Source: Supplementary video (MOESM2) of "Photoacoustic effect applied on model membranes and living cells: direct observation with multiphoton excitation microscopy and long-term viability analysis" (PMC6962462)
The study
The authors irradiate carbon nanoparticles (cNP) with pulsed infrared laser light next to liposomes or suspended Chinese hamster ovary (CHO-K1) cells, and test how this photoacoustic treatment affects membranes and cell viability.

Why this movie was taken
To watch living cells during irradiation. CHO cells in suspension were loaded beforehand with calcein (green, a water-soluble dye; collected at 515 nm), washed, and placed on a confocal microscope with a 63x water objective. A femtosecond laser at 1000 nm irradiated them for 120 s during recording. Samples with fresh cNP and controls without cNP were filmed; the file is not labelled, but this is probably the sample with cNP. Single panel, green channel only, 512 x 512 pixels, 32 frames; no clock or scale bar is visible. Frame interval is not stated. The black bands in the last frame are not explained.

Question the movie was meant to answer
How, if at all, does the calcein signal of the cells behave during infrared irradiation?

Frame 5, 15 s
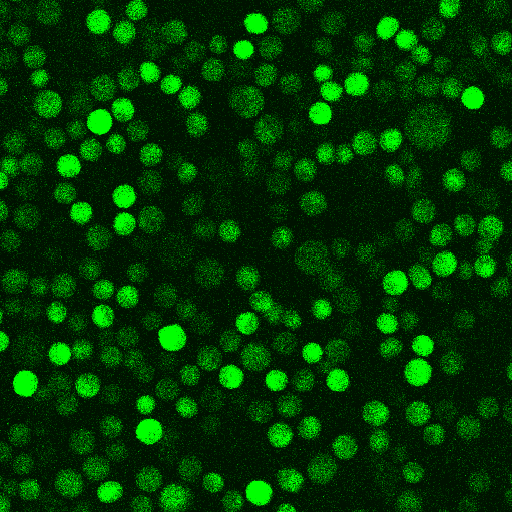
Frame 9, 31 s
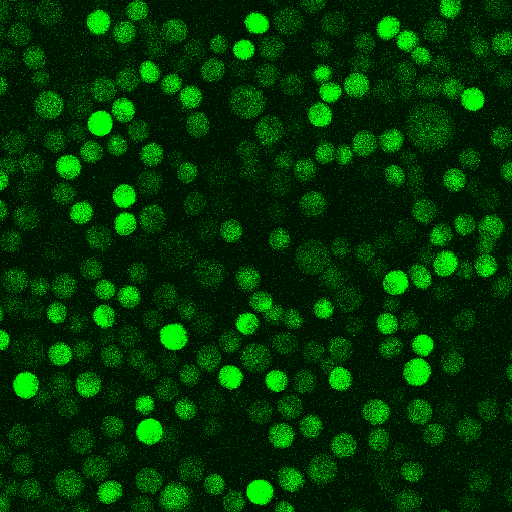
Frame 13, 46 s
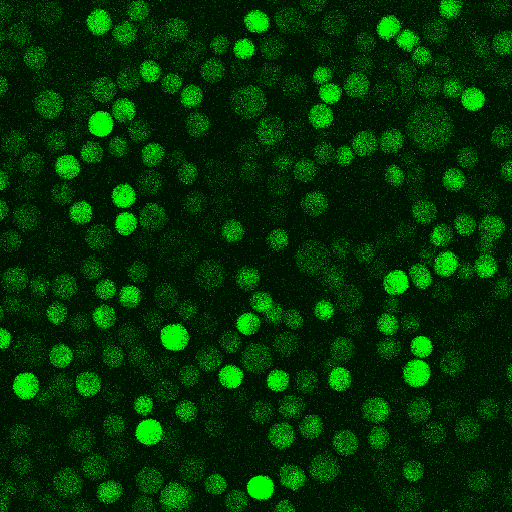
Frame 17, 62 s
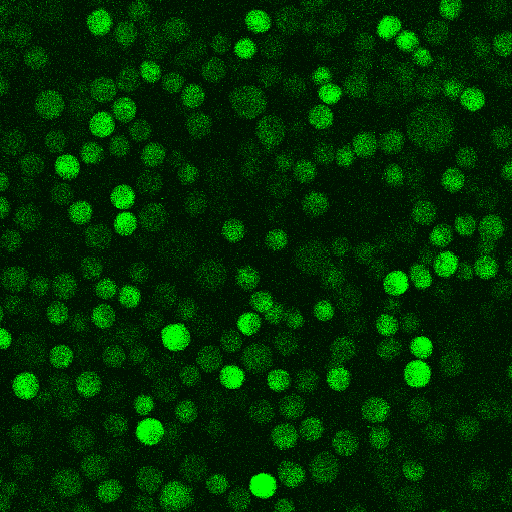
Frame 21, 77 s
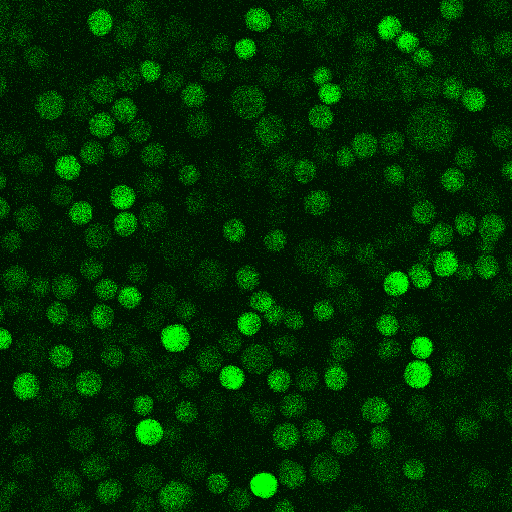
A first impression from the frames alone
Neighbours under the same scan switch into leakage tens of seconds apart. The upper-left saturated cell stays full until about 54 s and then declines without moving. The lower cell of the touching pair holds until about 65 s and then becomes dim, while its partner in contact stays bright to the end. Another bright cell below the centre had already emptied between 19 and 31 s. Seen: a late, cell-specific onset. Inference: discrete permeabilising events, such as a particle arriving at or heating next to one membrane, or a threshold crossed at different doses. Saturation can shift the apparent onset in the brightest cells but does not explain why the partner stays bright.

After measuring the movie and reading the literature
Some cells lose dye late and abruptly
Under one laser scan, probably with carbon particles present, 16 of 150 dye-filled cells first held their dye and then lost it faster, 8 of them with a clear break at their own moment, while none of 171 cells did so in the other film, taken to be the particle-free control.

What cannot be tested comes first: there is no particle channel, no entry dye, no z-stack and no second treated movie. The cause of any switch is therefore inferred.

Calcein-filled CHO cells lie almost still under an infrared femtosecond laser, probably with carbon particles. The first reader saw cells hold dye and then fade at different times, even when touching. I corrected for display clipping and followed every trackable cell.

The central example holds. The lower cell of the touching pair is flat to about 56 s and then loses dye at 0.03 per second, in place, to about a fifth. Its partner is not constant: it brightens early and then fades three to five times more slowly. The saturated cell above is a poor example, since clipping hides a decline already under way by about 43 s, and its neighbour fades from near the start. The early emptier goes from steady to background in about half a minute with its outline in place.

Across the field, 30 of 150 cells show accelerating loss, but only 16 survive removal of the first three frames; none of 171 does in the other movie, taken as the control. Synthetic breaks inserted into that movie's own traces are almost always found at 44-76 s, about half the time at 28 s and never at 16 s, so early switches would be missed. An abrupt break clearly beats a smooth acceleration in 8 of the 16; the other cells are weak or undecided, and smooth acceleration can itself trip the first test in 5-28% of trials. Only one of the 16 reaches background, and five fit a residual plateau, so wholesale emptying is not the rule.

The best reading is that a minority of cells become more permeable at their own times. Saturation, focus loss and ordinary bleaching do not explain the unclipped cases. Gradual dose-dependent damage remains open for about half the group, and particle-sensitised dye destruction is not excluded. Bright specks are not clearly enriched at onset and the background shows no usable dye rise. Neither a constant hazard nor a threshold can be claimed.

The paper plots whole-frame means and argues for graded, fast-healing openings; single-cell onset times do not appear in what I read. The nearest opened paper times onsets in photodynamically treated bacteria. What is left as new is a modest one: the same kind of staggered onset in mammalian cells with carbon particles, counted in one film.

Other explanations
1. Display saturation makes false plateaus. True for the saturated upper-left cell and possible at 700 units; it does not explain 13/90 barely clipped cells or 0 false positives up to 450 units. As whole explanation 3%.
2. Leaving the focal plane. Predicts shrinking discs; steepest-edge radius goes 9.5 to 10.5 px. Half-maximum radius did rise in several delayed cells (8.7 to 10.4 px in the lower pair cell), probably from an uneven cell flattening. Early brightening of some cells may be settling or rotation, so focus changes do occur. 7%.
3. Ordinary bleaching. The other movie loses about 7% per cell; steady bleaching has no delay. 3%. Particle-sensitised destruction of dye inside cells is not excluded: 10%.
4. Self-quenching hiding early leak. Needs millimolar dye (established knowledge); the uptake example used 400 uM outside, assumed to apply here. 5%.
5. Gradual rise of permeability with dose rather than discrete events. Fits 7 of 16 as well as a break does; disfavoured in 8. About 35% for the group as a whole, overlapping with the best explanation. Loss is weakly similar among cells 28-100 px apart (0.09-0.13, null sd 0.03-0.06), so local particle density or field effects may contribute.

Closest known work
PMC13628624 (opened, passages), nearest: single bacteria under photodynamic treatment, propidium entry fitted cell by cell, giving individually delayed onsets and transition times. Same: staggered onsets in one irradiated population. What is left as new: mammalian cells, carbon particles with infrared laser, dye loss over seconds, with no delayed cell in the other movie.
PMC6962462 (source, opened): same movie, mean decline only.
PMC4489806 (opened, passages): carbon particles with femtosecond laser, end-point calcein uptake in corneal cells; no live loss traces in the passages read.
PMC12111609 (opened, passages): single-cell ATP release peaking 4 s after one ultrasound pulse; no waiting time under repeated dosing.
PMC10308995, PMC6106998, PMC12663178: abstracts in search results only.
Seven searches showed no per-cell onset times of dye loss in carbon-particle photoporation.

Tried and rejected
First coordinates of the pair were wrong and corrected. First fit returned nothing and was replaced by a shape grid. Tracks that jumped or merged were excluded. The 30/150 count was cut to 16/150 because early brightening inflated it. 'Complete emptying' as a general feature was dropped: 1 of 16 reaches background. Swelling: not supported by the edge radius. Particle specks at onset: no clear link. Nearest-neighbour coupling under 28 px: 0.078, null sd 0.107, not detected. Incomplete frame 32 left out; the usual fits also omit frame 31.

